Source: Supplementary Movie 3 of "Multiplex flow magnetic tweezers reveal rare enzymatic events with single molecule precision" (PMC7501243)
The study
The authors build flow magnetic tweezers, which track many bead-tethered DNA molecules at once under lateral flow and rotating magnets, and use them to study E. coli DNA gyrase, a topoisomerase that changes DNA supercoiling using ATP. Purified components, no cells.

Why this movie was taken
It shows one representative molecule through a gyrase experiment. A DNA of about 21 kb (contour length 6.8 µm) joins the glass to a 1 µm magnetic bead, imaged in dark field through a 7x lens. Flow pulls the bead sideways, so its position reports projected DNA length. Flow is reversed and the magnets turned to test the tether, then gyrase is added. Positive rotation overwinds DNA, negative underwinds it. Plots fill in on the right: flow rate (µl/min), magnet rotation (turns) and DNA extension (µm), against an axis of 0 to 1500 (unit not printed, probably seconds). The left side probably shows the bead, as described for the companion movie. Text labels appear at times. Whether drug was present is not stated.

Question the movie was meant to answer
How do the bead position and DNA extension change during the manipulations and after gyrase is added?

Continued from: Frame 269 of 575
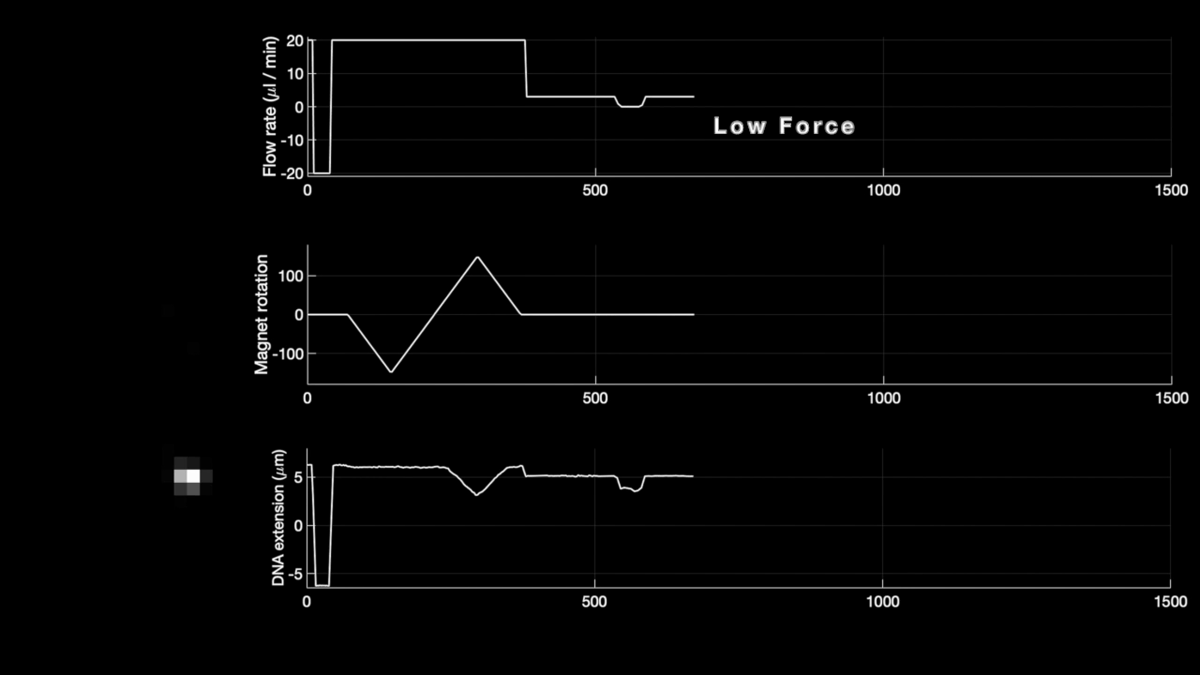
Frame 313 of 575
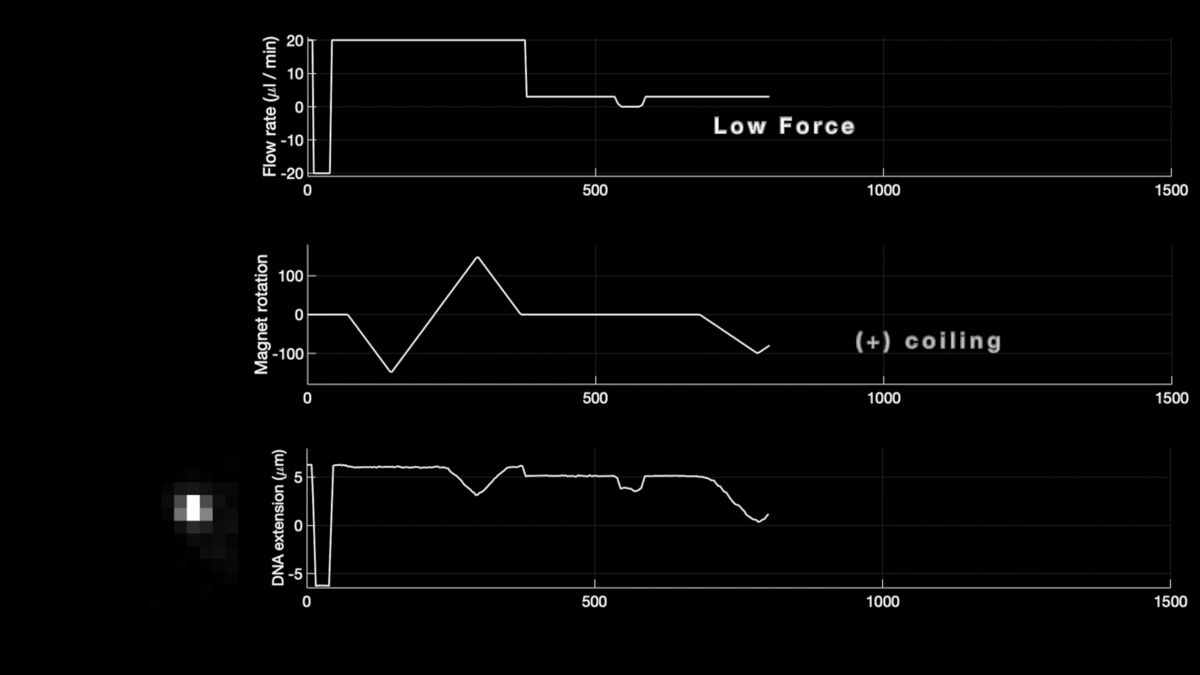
The DNA is now coiling into negative plectonemes, as predicted for underwinding at low tension. With flow steady at +3 µl/min, the magnets turn from zero to −100 at about one turn per axis unit. Extension barely changes for the first 10–20 turns, then falls nearly linearly from about 5 to 0.4 µm as the bead moves toward its anchor. At high flow, −150 turns caused almost no shortening, so this supports force-dependent melting as the earlier sink for negative turns.

Each turn now costs roughly 55–60 nm, about twice the high-flow value, and buckling starts sooner. Weaker tension opposes coiling less, allowing larger plectonemic loops.

The magnets then reverse to about −80, and extension recovers to about 1.1 µm as plectonemes begin unwinding. Despite the "(+) coiling" label, the DNA remains net underwound. Both changes follow the magnets, so gyrase is not needed to explain them. Near 0.4 µm, bead contact with the glass could limit further shortening.

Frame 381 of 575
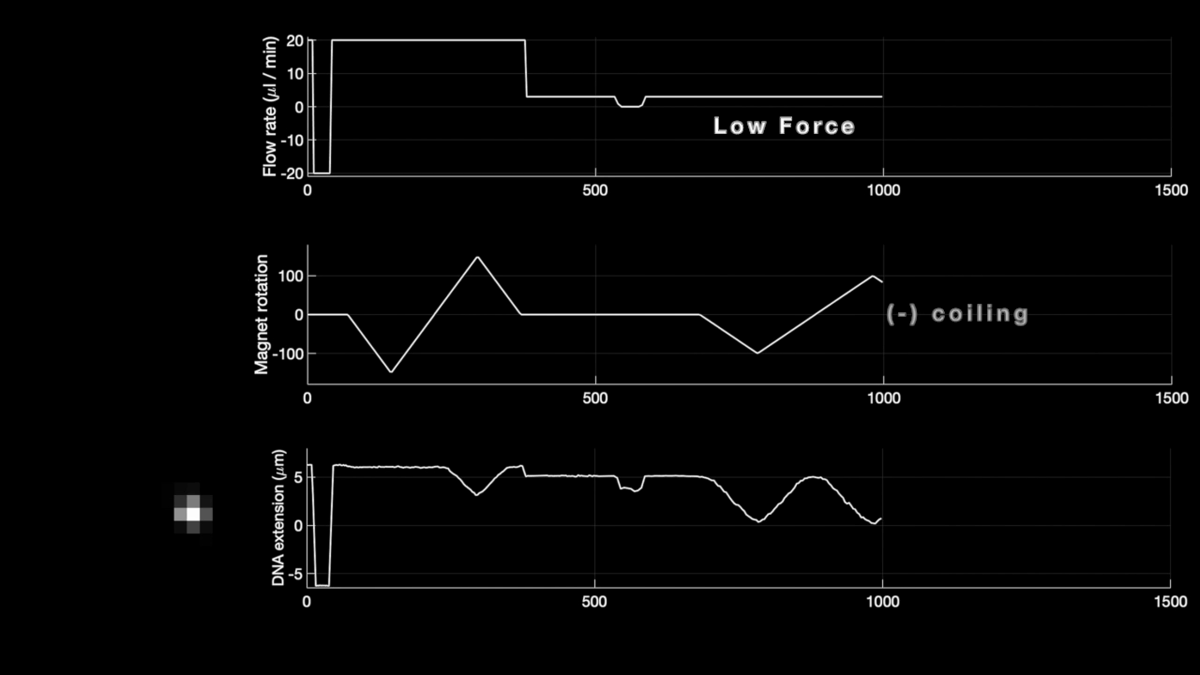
The DNA unwinds its negative plectonemes, passes through its relaxed state and coils just as strongly the other way. As the magnets turn from −80 to +100 at low flow, the bead moves away from its anchor and back. Extension climbs to about 5.0 µm near zero turns, then falls to about 0.2 µm, at roughly 55 nm per turn on both arms.

This near-symmetry, set against the one-sided response at high flow, strengthens the case for melting there: at low tension, bending into plectonemes absorbs either sign of twist. Reaching 0.2 µm also shows that the earlier 0.4 µm was not a hard floor set by bead contact.

The peak stays within a few turns of zero, so the linking number has not measurably drifted. An active gyrase would probably shift the peak toward positive rotation and blunt the positive arm; neither is seen. The magnets have now reversed to about +83, and the DNA regains about 0.5 µm. Despite the "(-) coiling" label, it is still overwound and is losing plectonemes.

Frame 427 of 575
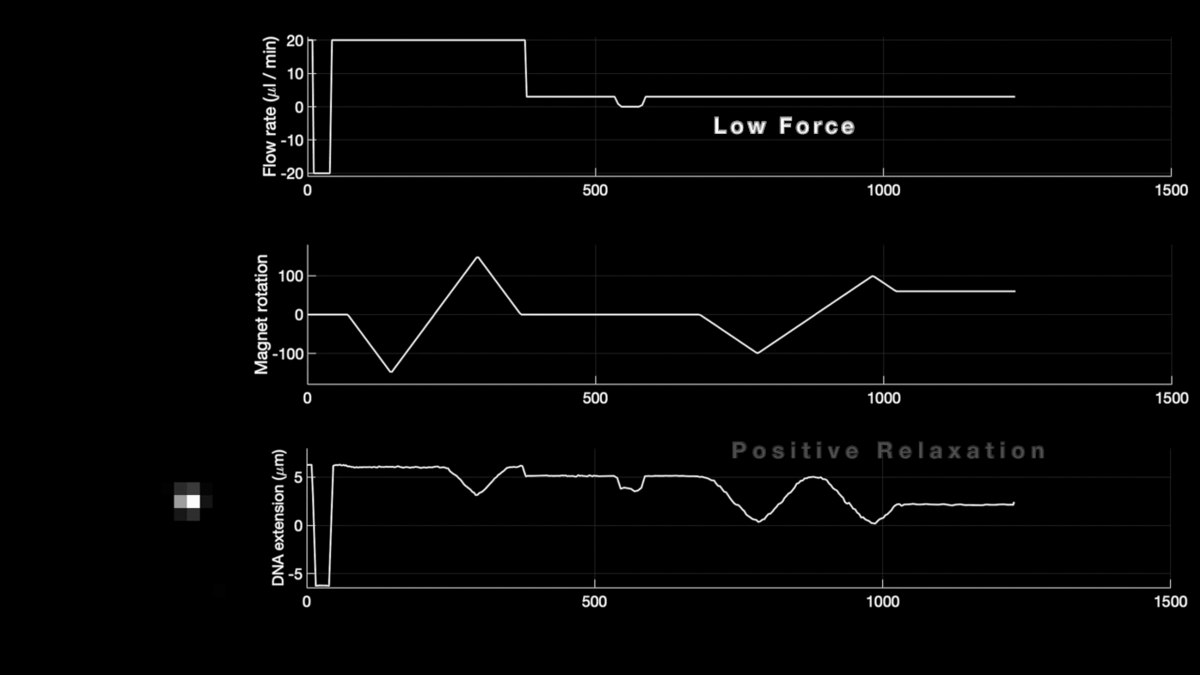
The DNA is held overwound as a steady substrate, and in the last few readings it may be starting to lose positive turns. The magnets unwind from +83 to +60 and stop, so extension rises to about 2.2 µm and stays there for roughly 200 axis units. At about 55 nm per turn, some 50 positive turns remain in plectonemes.

The plateau varies by only about 0.1 µm, a couple of turns, so no sustained relaxation or swivelling occurs. One gyrase cycle should lengthen the tether by about 110 nm, so repeated cycles would have shown. Gyrase was probably absent or not yet engaged. If the earlier pause was a switch to enzyme, it may have needed this long to flow in.

As "Positive Relaxation" fades in, extension ticks up to about 2.4 µm with magnets and flow unchanged. This could be gyrase's first few cycles. A nick should release everything at once, back to about 5 µm, but a rise this small and new cannot yet settle it.

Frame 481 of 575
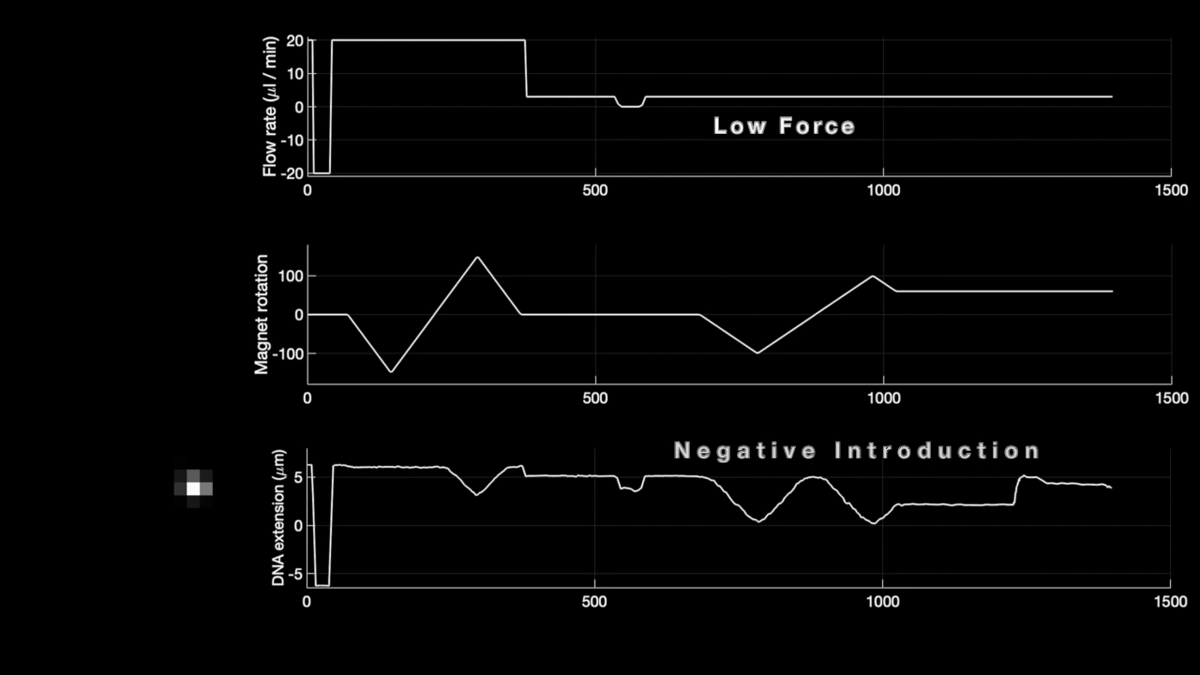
Gyrase is now probably acting on the DNA: it removes the positive supercoils in one rapid run, then appears to underwind the molecule in a shorter burst that stalls. With magnets fixed at +60 turns and flow steady, extension climbs from 2.2 to about 5.1 µm within roughly 15–20 axis units, so the earlier uptick was the start of real relaxation. Some 50 turns leave the plectonemes, about 25 cycles. If units are seconds, that is about three turns per second; gyrase in living Salmonella is quoted at 4–5 per second (PMC3420936), so one processive enzyme could do this, though several are not excluded.

Extension stays near 5.0 µm for about 20 units, as if the first negative turns were stored as twist. It then falls to about 4.4 µm between roughly 1268 and 1285. A nicked tether should stay near 5.1, so the loss supports negative plectonemes, as "Negative Introduction" claims. On the low-flow underwinding curve this burst adds nearly 20 negative turns, about one cycle every two units. Extension next drifts only to 4.2 µm over about 100 units, before dipping to about 4.0. Growing opposing torque or a pause could explain the stall. DNA wrapped by bound gyrase could also cause some shortening, and no magnet turns here test the DNA's linking number.

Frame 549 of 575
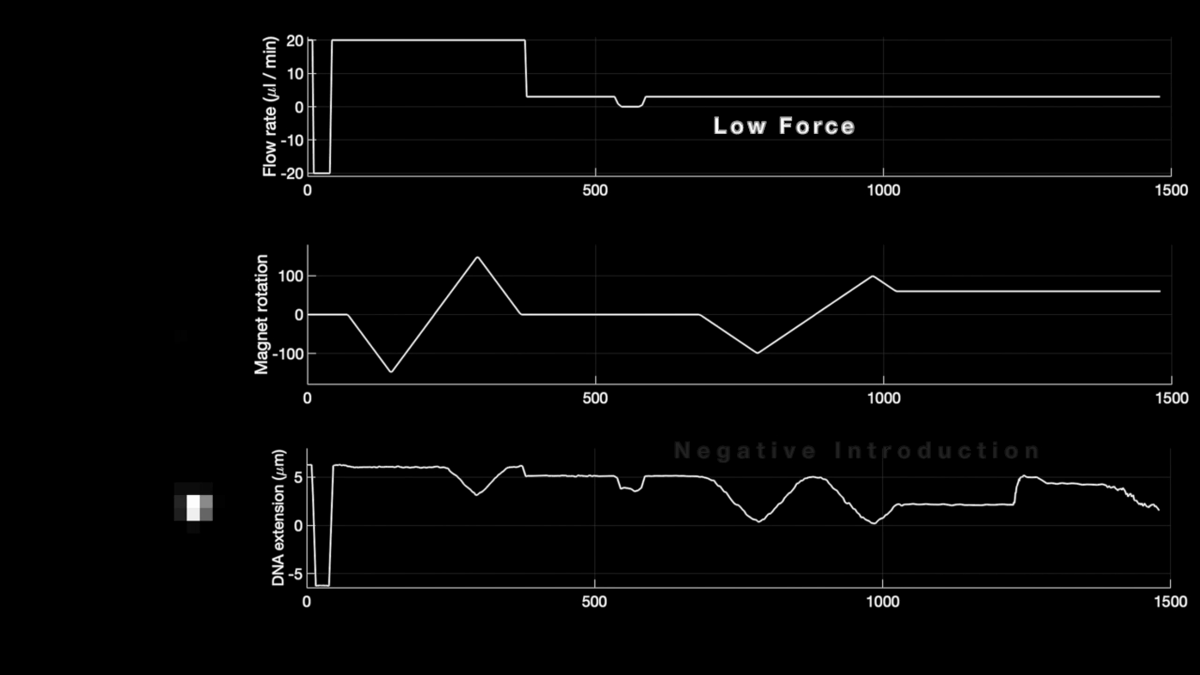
Gyrase appears to be underwinding the DNA again, in bursts. With the magnets fixed at +60 turns and flow at +3 µl/min, extension falls from about 4.0 to 1.6 µm over roughly 85 axis units, and the bead moves toward its anchor. On the low-flow underwinding curve, 1.6 µm corresponds to about −75 turns, a supercoiling density near −0.037. Going from +60 to −75 would take nearly 70 cycles.

This fall averages about one cycle per four units, but it is not steady. Extension drops from 3.8 to 3.1 µm in about 8 units, and from 3.1 to 2.2 µm in about 15, with nearly level stretches before and after. Within these drops gyrase would complete about one cycle every two units, close to its first underwinding burst. That weakens my suggestion that growing torque explained the stall: torque should stay nearly constant once plectonemes form, so pauses or changes in bound enzyme are a better guess.

Near 1465 extension rebounds by about 0.2 µm before falling again, which might be a wrap releasing or a plectoneme fluctuation. Compaction by many bound gyrases could also shorten the DNA, and only magnet turns could separate this from true negative supercoiling.

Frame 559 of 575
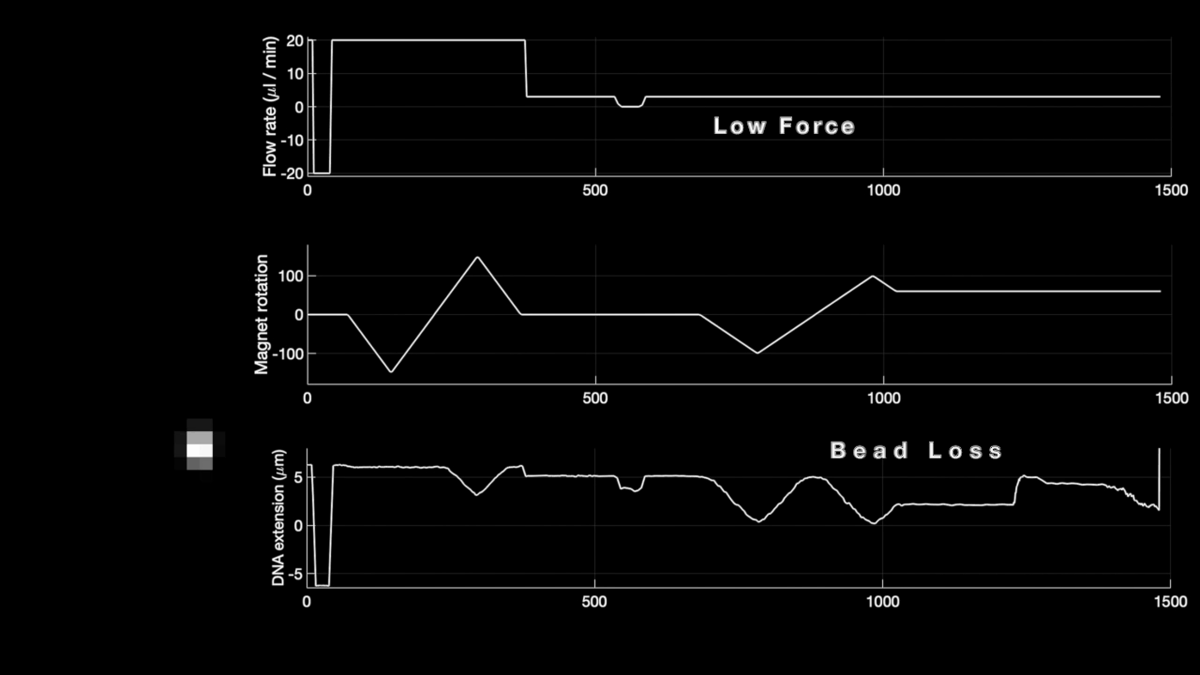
The DNA has let go of its bead: the connection between glass and bead has failed somewhere, and the flow is carrying the bead downstream. With flow still at +3 µl/min and magnets at +60 turns, extension is falling quickly, from about 1.9 to 1.6 µm in 5 axis units. It then jumps to near 5 and on to about 8 µm, within a few axis units at most. The bead image moves with it, and intact duplex cannot reach 8 µm because its contour length is 6.8 µm. At the reading near 5 µm the bead's image is dim and drawn out along the flow from its last tethered position, as expected of a bead caught moving during one exposure. A nick that released the supercoils just before the loss could also smear it.

Tension is only about 0.4 pN, and the tether earlier survived several times more, so simple overload is unlikely. The movie's own description calls this a DNA break during a burst of negative supercoiling, which the fast shortening just beforehand fits. A double-strand break held by gyrase may have come apart, but the frames cannot exclude failure of an aged end attachment.

The bead's free departure argues against sticking to glass as the cause of the earlier shortening. Negative supercoiling remains likely, but its magnet test is now impossible.

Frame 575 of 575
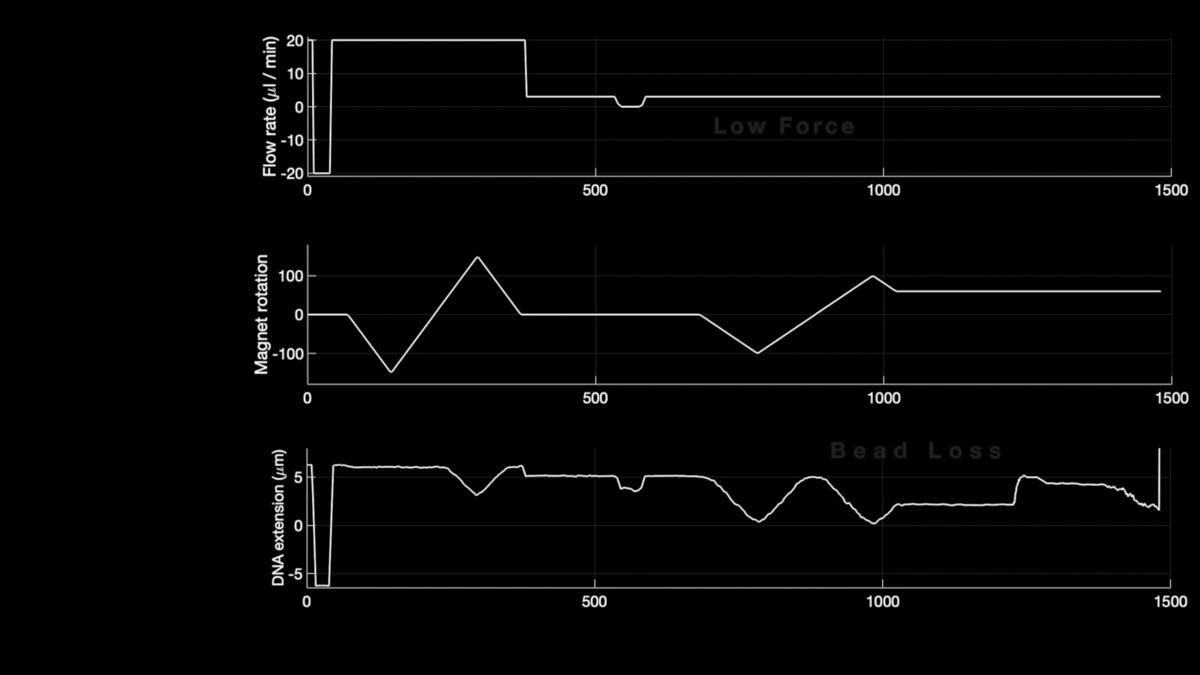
The freed bead is being swept along by the flow, so the DNA no longer links it to the glass. Its image goes from a compact spot about 8 µm from the anchor to a dimmer streak some 10–17 µm downstream, wholly beyond the DNA's contour length. A streak is expected if the bead crossed several micrometres during one exposure. Each new image lies farther along the flow, which favours a bead in transit as the source of the reading near 5 µm, although a nick just before loss is still possible.

After that, nothing more happens to the molecule; the last streak is a held image that fades with the labels, and the traces stop near 1480.

Overall, the tether held twist, gyrase probably removed about 50 positive turns rapidly, and shortening in bursts and pauses followed, consistent with negative supercoiling. Wrapping by bound gyrase remains an alternative, and the cause of the final break is unknown.

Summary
One DNA duplex, held between glass and a magnetic bead, converts twist and tension into length. Times are axis units, probably seconds, as labelled in the companion movie. Flow reversal swung the DNA between about +6.3 and −6.3 µm (0–45), as a single anchored tether should. At high flow (70–370), −150 turns barely shortened it, but +150 coiled it to 3.1 µm, so it held twist and probably melted when underwound. At low flow it relaxed to 5.1 µm (from 380), slackened during a flow pause (535–585), and then coiled almost equally with −100 and +100 turns (680–980). Parked at +60 turns, it stayed near 2.2 µm until about 1225. It then lengthened to 5.1 µm within 15–20 units, as expected if gyrase removes positive supercoils. It shortened in a burst to about 4.4 µm (1268–1285), stalled for roughly 100 units, and fell in further bursts to 1.6 µm, consistent with negative supercoiling. Near 1480 the tether failed.

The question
The movie answers this partly. It clearly shows that extension follows flow and magnet turns before gyrase acts: reversal (frames 13–43), high-force coiling (115–195), the force drop (197) and low-force coiling (313–381). With magnets and flow fixed, the DNA then lengthens from 2.2 to 5.1 µm and shortens to 1.6 µm, with the bead moving away from its anchor and back (427–549). This fits positive relaxation followed by negative supercoiling. The attribution to gyrase rests partly on the labels: enzyme arrival is not marked, there is no enzyme-free or ATP-free control, and bead loss (554–575) prevented a final magnet test. In the companion movie, a tether shortened in the same way lengthened from about 0.7 to 4.8 µm as soon as the magnets turned positive, which supports true negative supercoils there.

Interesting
First, shortening stalls near 4.2–4.4 µm for about 100 units, then resumes. On the low-flow curve this is roughly −30 turns. The companion tether passed through the same lengths without such a stall, so a fixed torque limit is unlikely. It could be a gyrase pause, or dissociation and replacement. The stall is clear; its cause is uncertain. Varying enzyme and ATP, or washing out free enzyme during the stall, would help.

Second, the final descent is made of bursts at about one cycle every two units, separated by level stretches and one rebound of about 0.2 µm. The rebound could be a wrap releasing, slipping turns or a plectoneme fluctuation. I have low confidence in its cause, because one trace at this resolution cannot separate them. Compare magnet-made supercoils at the same extension, and nicked DNA with gyrase, which can wrap but cannot hold supercoils.

Third, the tether fails at low tension during apparent gyrase activity, after surviving more. The movie's description calls this a DNA break during a burst of negative supercoiling, so a gyrase-held double-strand break may have separated; the frames alone cannot rule out an aged attachment. Compare loss rates across many tethers without gyrase, with cleavage-deficient gyrase, and with a cleavage-stabilising drug such as ciprofloxacin.

